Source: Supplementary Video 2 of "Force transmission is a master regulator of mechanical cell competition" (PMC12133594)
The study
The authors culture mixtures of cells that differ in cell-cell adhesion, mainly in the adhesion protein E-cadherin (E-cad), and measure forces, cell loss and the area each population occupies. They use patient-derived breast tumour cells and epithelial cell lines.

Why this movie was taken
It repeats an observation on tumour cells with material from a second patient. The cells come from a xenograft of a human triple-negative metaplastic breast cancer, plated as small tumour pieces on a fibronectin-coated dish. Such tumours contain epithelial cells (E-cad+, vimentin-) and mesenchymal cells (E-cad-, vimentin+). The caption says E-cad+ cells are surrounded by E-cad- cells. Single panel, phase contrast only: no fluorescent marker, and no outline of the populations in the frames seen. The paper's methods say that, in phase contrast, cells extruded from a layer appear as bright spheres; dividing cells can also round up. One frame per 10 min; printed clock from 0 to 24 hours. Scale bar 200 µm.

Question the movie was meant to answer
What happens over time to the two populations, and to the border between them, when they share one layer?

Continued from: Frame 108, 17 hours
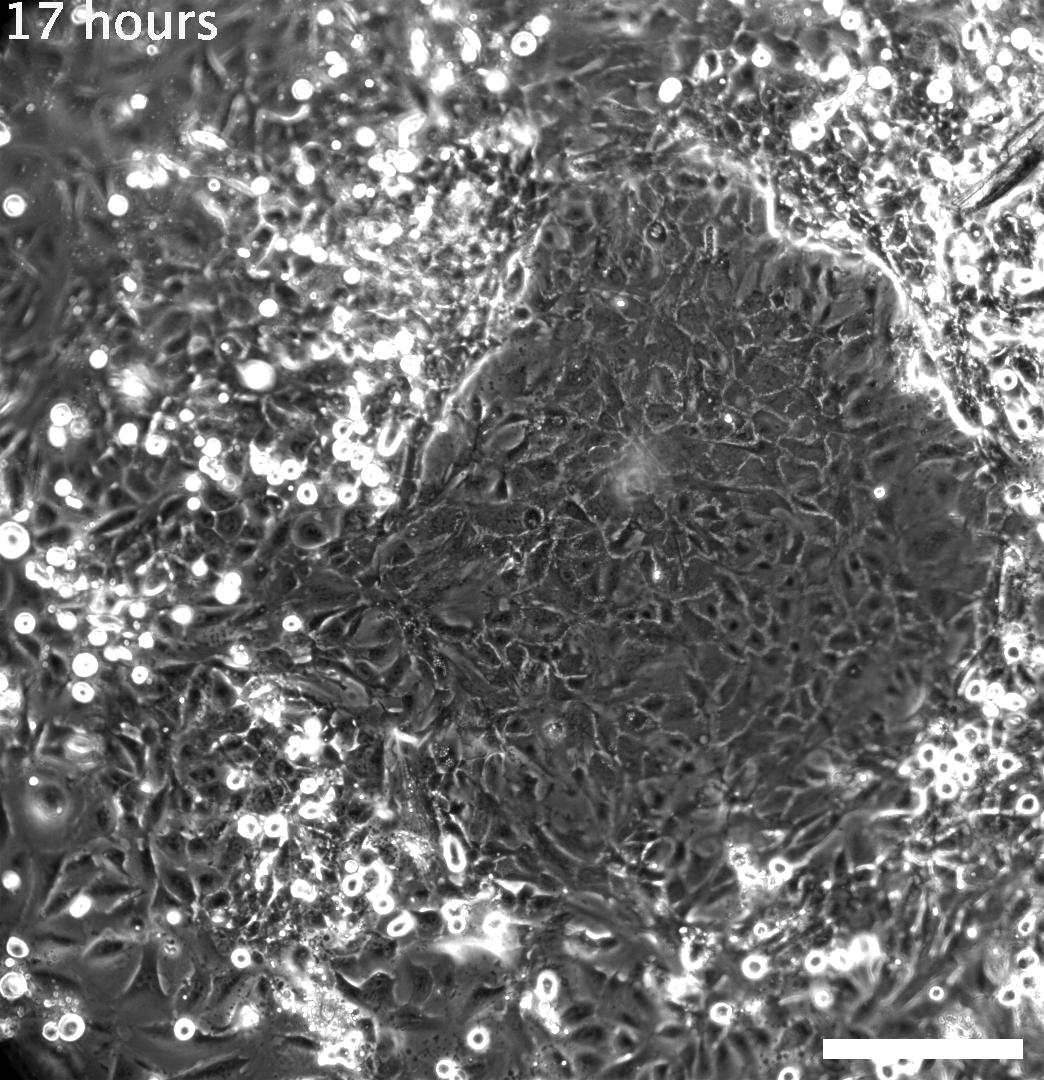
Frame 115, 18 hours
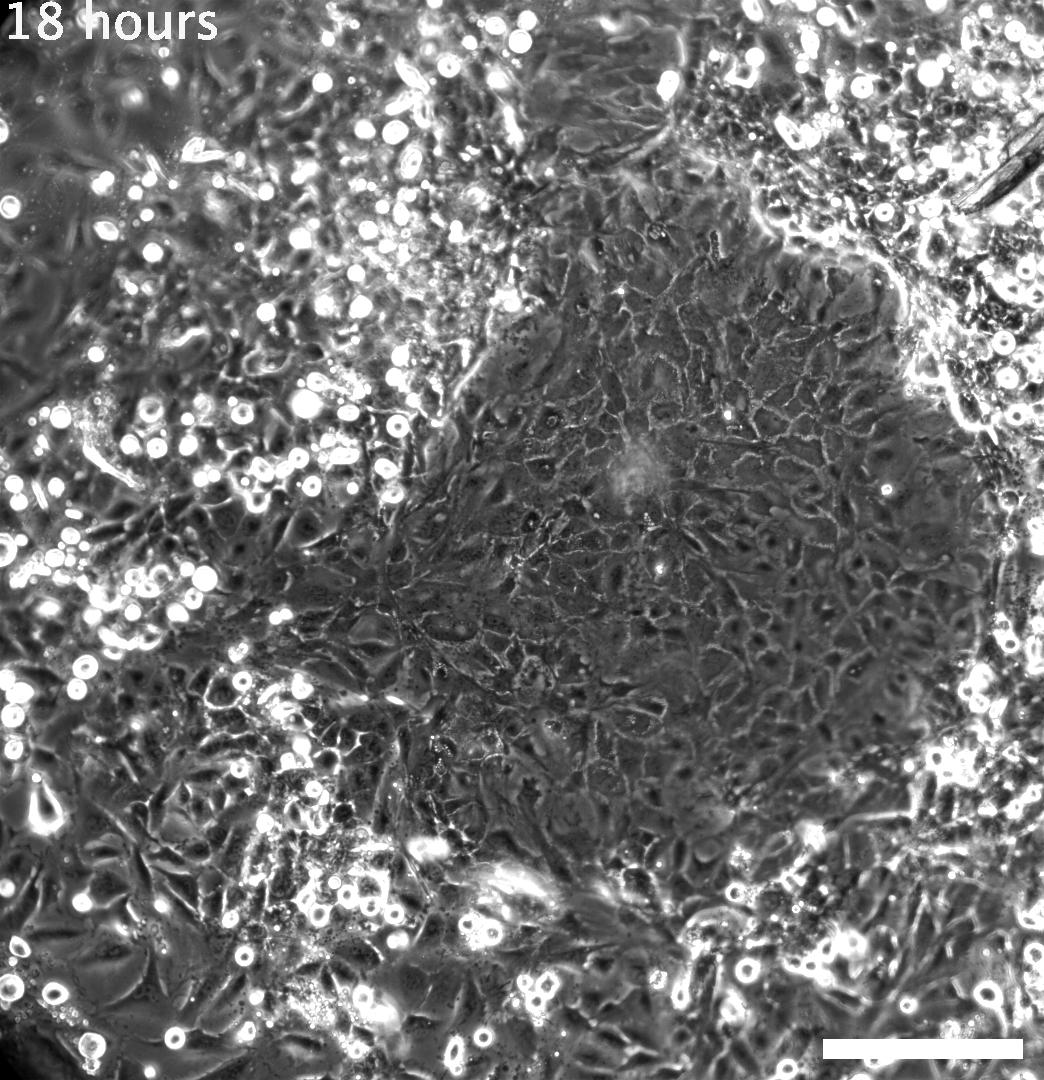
The interface keeps turning over while the island gains about 1% in area, mostly at its left flanks. At the left tip, the sphere I thought unlikely to be in ordinary mitosis becomes two small, similar, touching bodies within about 20 minutes and holds that form. I should correct that doubt: a slow division now fits, though apoptotic splitting remains possible until the pair respreads.

In the surrounding layer, rounded cells gather into a denser cluster beyond the tip, replenishing those lost earlier through local rounding or drift. Farther down, a large, well-spread cell stays flat most of the hour, then contracts into a bright teardrop within about 10 minutes. That speed suggests actomyosin contraction with abrupt loss of matrix grip, preceding detachment, death or mitotic entry. Bright angular outlines also multiply among polygonal cells below the tip, perhaps as contacts loosen.

The upper-left edge breaks into shorter segments, so its smoothing was transient; the upper-right front becomes patchier but holds its position.

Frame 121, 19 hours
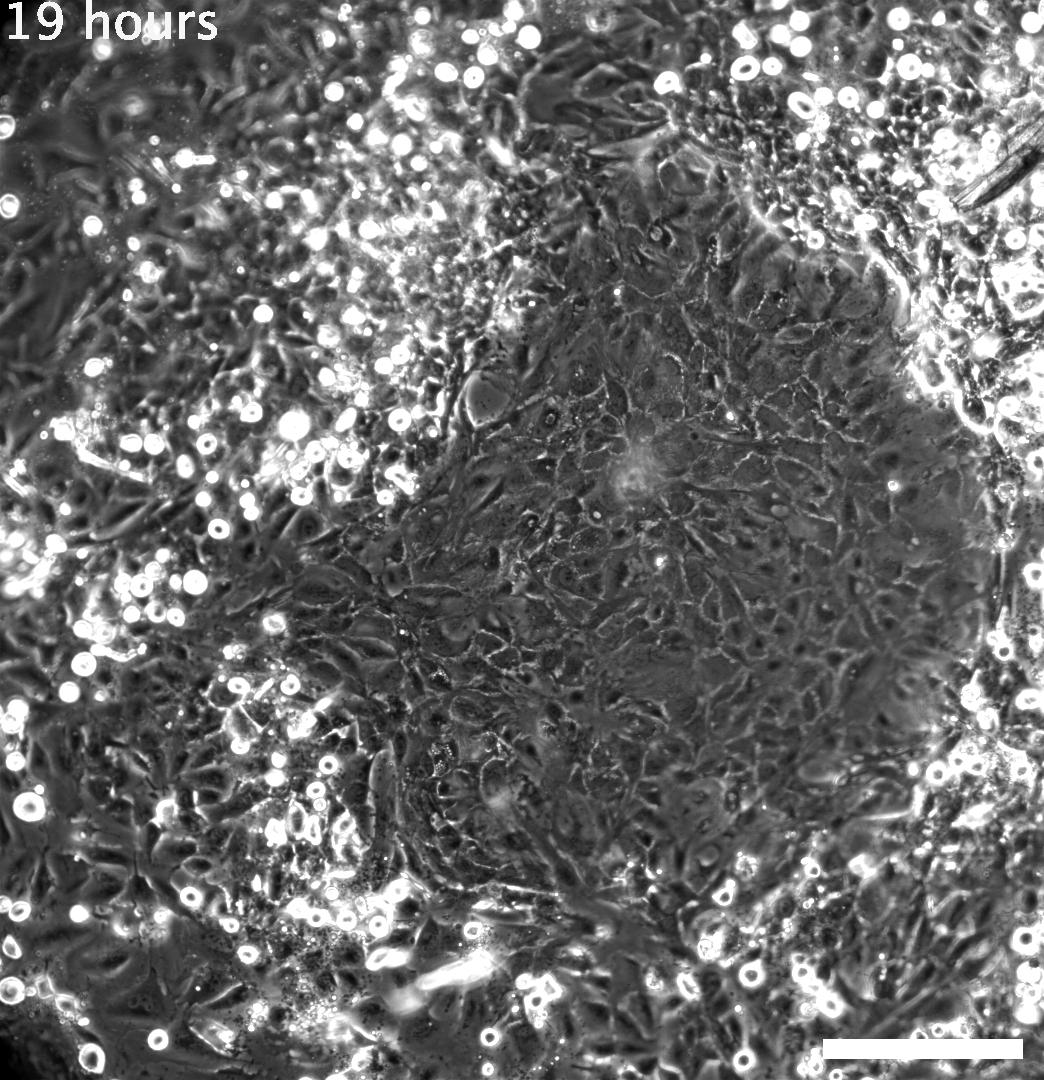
The island gains about 1% in area, slower than before, and its left flanks are disturbed. On the upper-left flank a smooth, translucent dome about 45 µm across appears within about 10 minutes, where the bright edge then becomes indistinct, and lasts to the end of the hour. Along the lower-left flank a slender, smooth-edged body widens over about 20–30 minutes to roughly 80 µm long. Both could be swelling blebs on dying cells, or cell edges lifting as contacts or matrix grip fail. The upper-right front holds its position.

Outside, the teardrop cell completes its retraction into a sphere within 10–20 minutes and stays undivided, so detachment or mitosis remains possible. Nearby, spread cells become radially arranged, and a bright, irregular cell then appears beside them; a local contraction or extrusion would fit.

The pair at the left tip has not respread but merged into one irregular body, so I now favour death over division there.

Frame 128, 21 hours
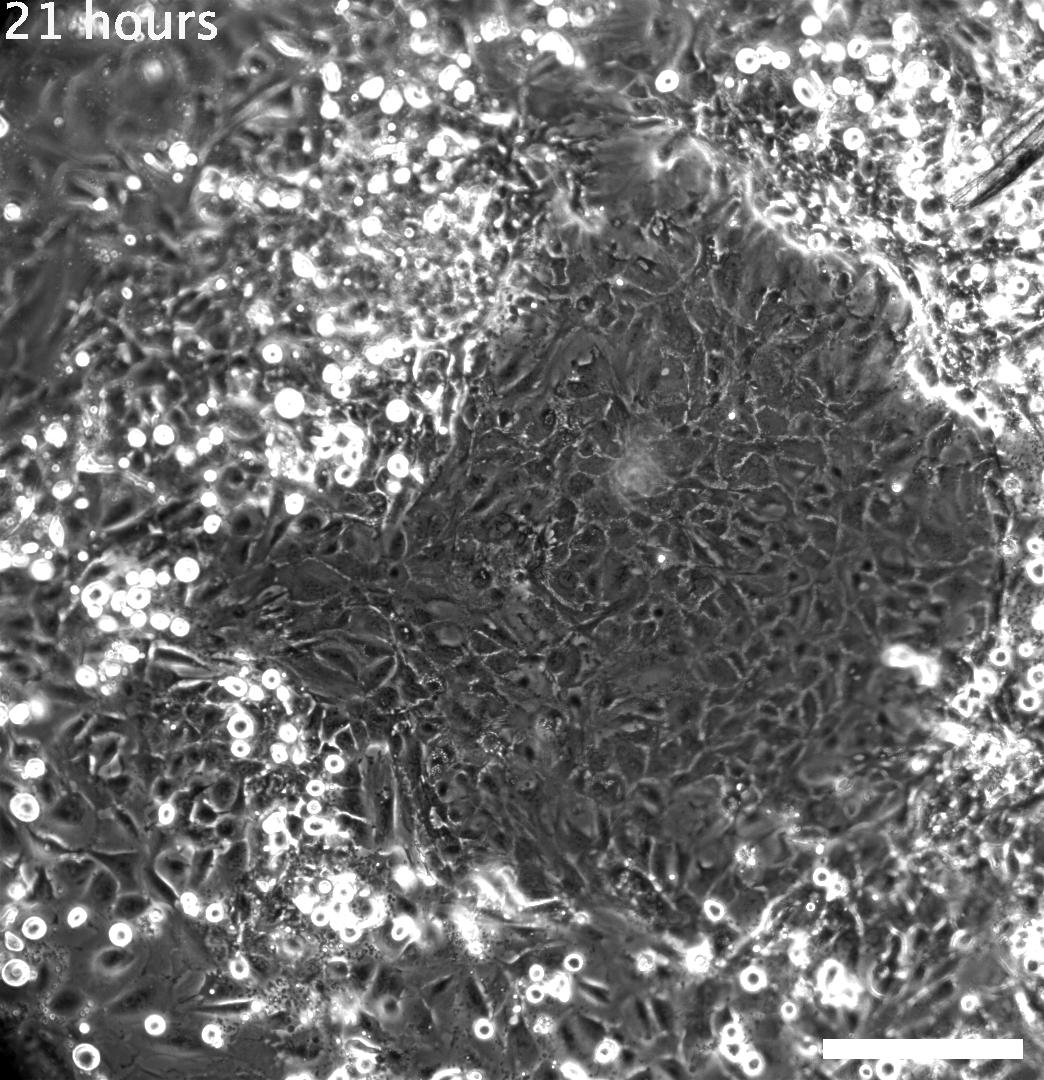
The island reinforces its upper borders while gaining about 2% in area, at its left tip, top and lower edge by around 5 µm each. Along the upper right, a bright, nearly continuous front now stretches toward the island's top, with broad, flat cells fanned just inside it. Spreading island cells compacting their neighbours or a contractile boundary could produce this, but displacement of this front is within about a cell width. On the upper-left flank, the translucent dome shrinks steadily over 40–50 minutes and a segmented edge of elongated cells returns, favouring a deflating bleb or slowly settling lamella over lasting border failure.

The slender body on the lower-left flank instead broadens into a flat panel and persists, so a spread cell or lifted sheet edge now seems likelier than the dying-cell bleb I suggested. The irregular body at the left tip clears without an obvious gap, supporting death and detachment. Just below, elongated bright-edged cells appear late, perhaps contracting or lifting. Within the sheet behind both left flanks, a few granular bodies lie in round, dark-rimmed spaces among intact cells, perhaps corpses held inside neighbours.

Outside the lower-left flank, separate rounded cells gather into a dense clump, probably shed cells adhering together. The large sphere remains undivided.

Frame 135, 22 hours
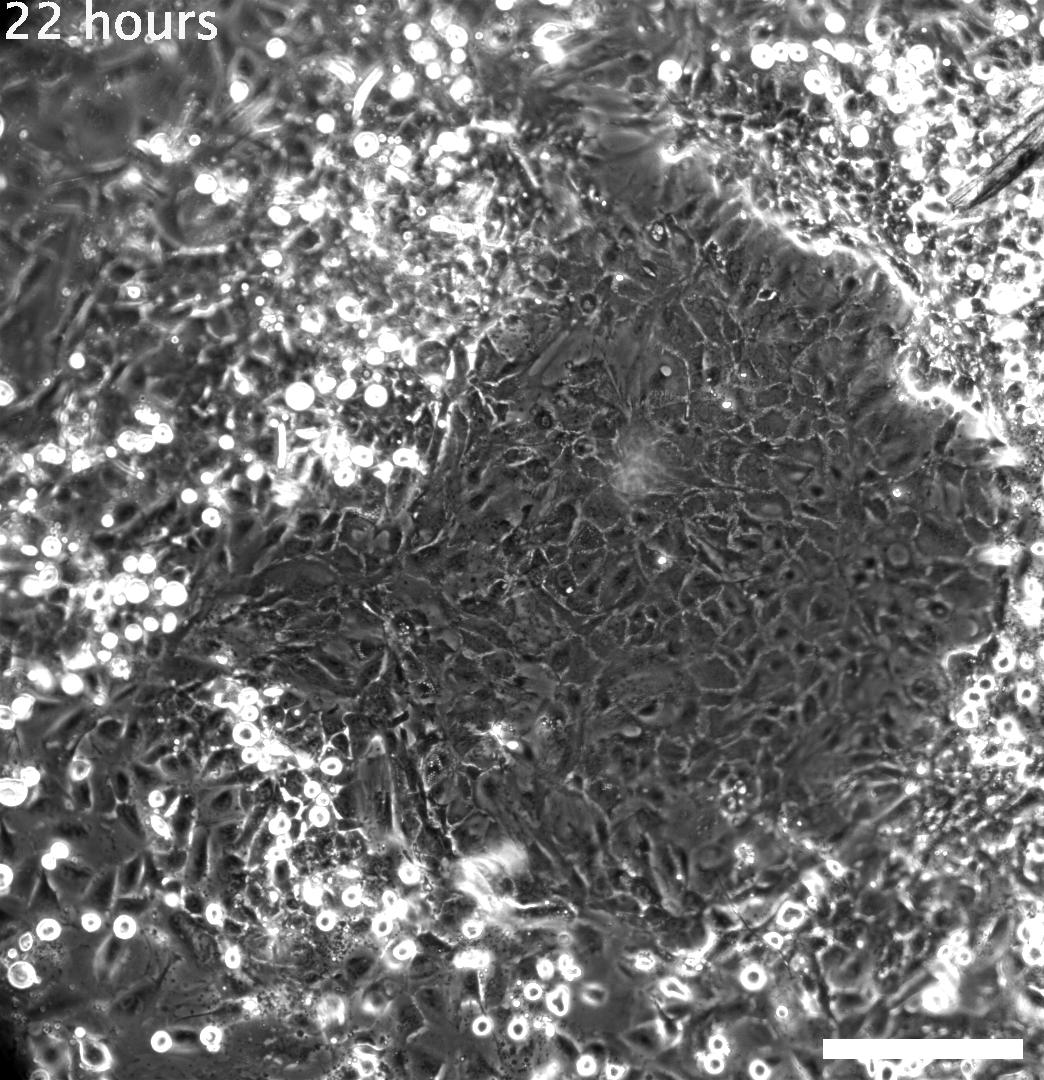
The island gains about 2% in area, its left tip and lower edge each moving some 6 µm, while loosely attached cells are redistributed around and over it. Two bright, blurred bodies near the lower-right border travel roughly 200 µm up the right edge within the hour, while the packed cells beneath move only a few micrometres. They are probably detached cells or fragments drifting above the sheet, not border migration. The dense clump outside the lower-left flank also breaks up into scattered spheres over granular residue, so its adhesion was weak. A bright, blurred mass at the bottom border keeps changing shape in place, perhaps a lifted, tethered cell.

Just below the left tip, the elongated bright-edged cells lose their outlines within about 20 minutes, favouring respreading over lasting detachment. In the lower-left island, a star-shaped bright body appears abruptly midway and persists among intact neighbours. This could be a dying or extruding cell, or settled debris. The upper-right front becomes sharper without clear advance, the flat panel persists on the lower-left flank, and the large sphere remains undivided.

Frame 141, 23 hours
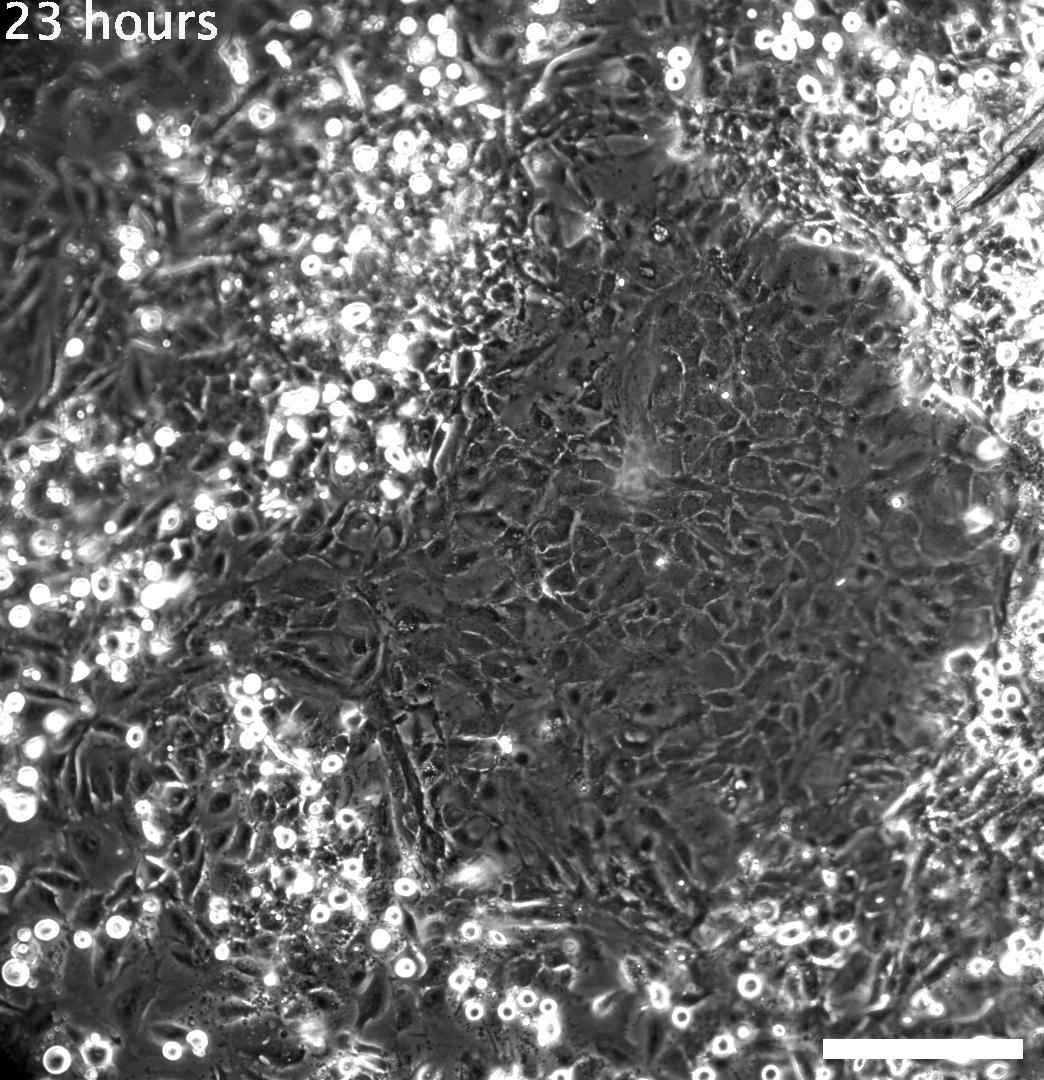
The island gains about 1% in area, but the front that had been sharpening on its upper right slackens. Over roughly the last half hour the bright line fades and breaks up near the island's top, where granular polygonal cells now blur into the flat fan, while a shorter segment persists farther down in almost the same place. Falling edge tension or decompaction of neighbours would fit, though a focus shift probably contributes.

On the lower-left flank, the flat panel holds most of the hour, then gives way within about 10 minutes to dark, slender, elongated cells. That favours a lifted or weakly attached edge retracting or settling over the stably spread cell I allowed. The star-shaped body in the lower island gains a straight process about 60 µm long, making settled debris less likely; a cell protruding or retracting fits better. The blurred mass at the bottom border swings and shrinks without leaving, supporting a tether.

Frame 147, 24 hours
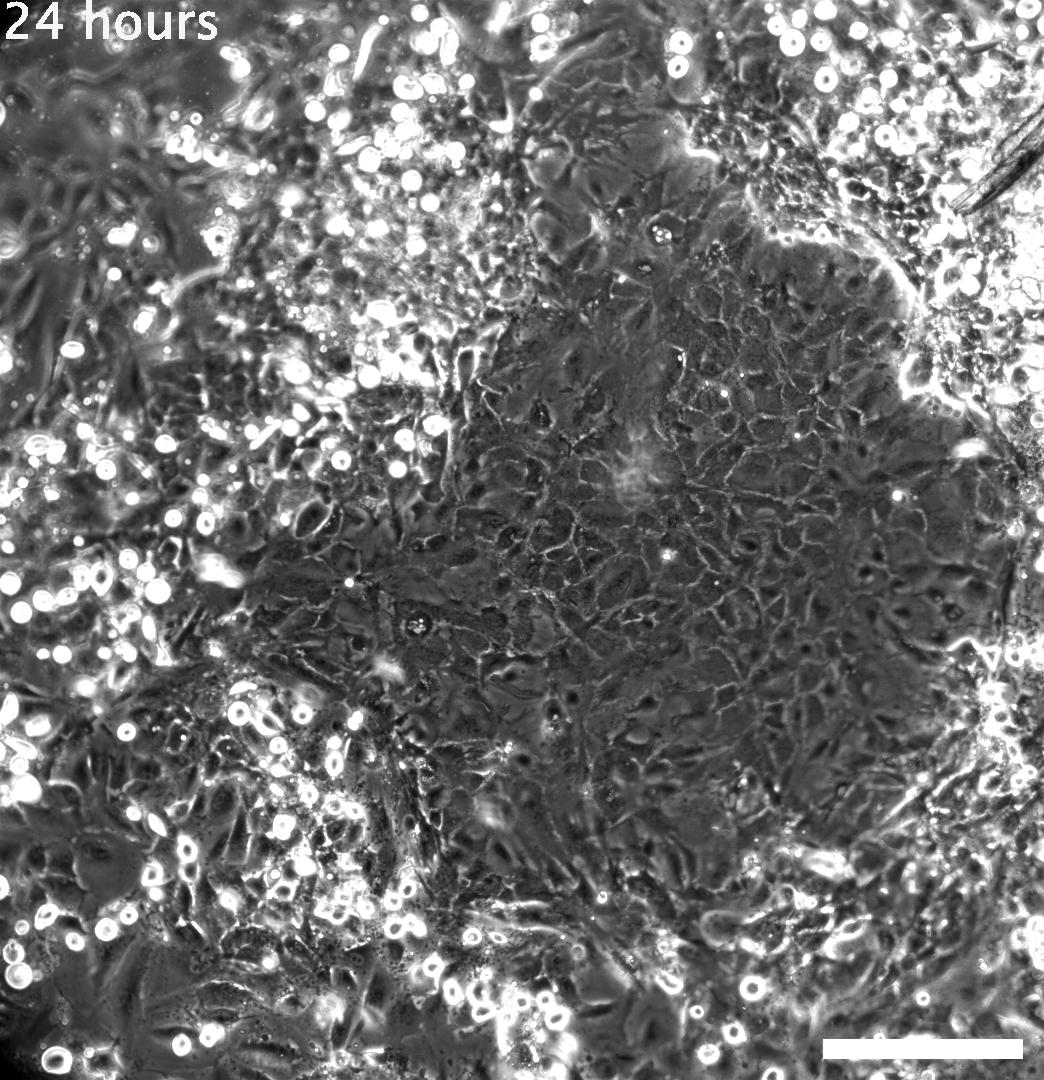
The island pulls its upper-right border taut again: within about 20–30 minutes the broken front becomes a nearly continuous, scalloped bright edge reaching toward the island's top, along almost the same line. The slackening in the last note was therefore transient, or partly focus. Renewed edge tension or compaction of the granular cells outside would fit.

Within the lower island, the star-shaped cell's straight process disappears and only faint residue remains among intact neighbours, favouring retraction and clearance of a dying cell over protrusion. Nearer the left tip, a granular body already lying in a round, dark-rimmed space persists and its granules brighten, perhaps a corpse being broken down inside a neighbour or a cell dying in place. The slender cells on the lower-left flank lose definition as rounded cells crowd outside.

The island gains about 1% in this last hour, and small gains in every interval have added up: the sheet that began at about 0.22 mm² now covers about 0.33 mm², roughly half as much again.

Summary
An island of tightly joined polygonal cells, probably the E-cad+ population, enlarges steadily within a layer that turns over heavily. Following its edge cells from 0 to 24 hours, its area rises by about half, from roughly 0.22 to 0.33 mm², by 1–2% of its size in most hours and without a pause or reversal. E-cadherin junctions are known to couple neighbouring actomyosin networks, which could help such a sheet spread as a unit. Island cells move outward together on opposite sides, which stage drift cannot explain: about 60–110 µm on the left flanks, 60–70 µm at the right and bottom, 50–80 µm at the top, and 40–60 µm along the higher part of the upper-right front. The upper-left edge moves least, about 15–40 µm, and a notch low on the upper right hardly moves. At the left tip the visible front advances farther, about 130–150 µm, than the cells tracked behind it.

The border fluctuates as it advances: the upper-left edge loosens around 13–14 hours and re-forms by 15, and the upper-right front slackens near 23 hours and tightens by 24. Outside, cells round, bleb and fragment, and some probably divide. Bright rounded cells and debris rise from about 4% to over 10% of the outside area. Rounded cells inside the island stay at zero to two at a time, and the sheet remains continuous.

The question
The movie answers partly. The cohesive island gains ground and the surrounding population loses it along most of the border. The gain is uneven but sustained. The border persists rather than dissolving by mixing, and its upper-right part becomes sharper and scalloped by 18–24 hours. Rounding and fragmentation are concentrated outside, consistent with greater cell loss there, but are densest some 60–220 µm from the border rather than right against it; drifting debris blurs where each cell was lost. Without labels, identities are inferred, and some gain at the tip could be outside cells flattening. Adhesion, tension, compaction, proliferation and death cannot be separated as causes. In other epithelia, crowding by neighbours can itself kill sensitive cells [PMC4848481].

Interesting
1. Island cells probably enlarge as the island grows. A patch of the lower island, followed by its own cells, spreads about 1.8-fold, and the spacing of cell outlines in the lower island widens from roughly 26 to 32 µm. With so few rounded cells inside, spreading may supply much of the new area. Confidence is moderate, because the spacing measure is coarse and divisions without clear rounding would be missed. Membrane labelling with segmentation, plus EdU, would separate spreading from division.

2. Island cells may engulf corpses. Round, dark-rimmed spaces holding bright granules appear within the sheet from about 15 hours; one near the top lasts to the end. Earlier, a slender cell leaves the lower border at about 3 hours, rounds up inside the island, and is probably the cell that becomes a lasting granular body there by 8 hours. Epithelial cells are known to engulf apoptotic cells [PMC5712531], but entotic cells or cells dying in place would look similar. I am confident of the structures but not of their nature. A pH-sensitive dye in the outside cells, with LAMP1 and cleaved caspase-3 staining, would test this.

3. Border segments behave differently: the upper right forms a scalloped front with flat cells inside it, while the left tip advances with a diffuse edge. Local tension or neighbour crowding may set the mode. The difference is fairly clear; its cause is speculative. Laser ablation, traction microscopy and myosin imaging could test it.

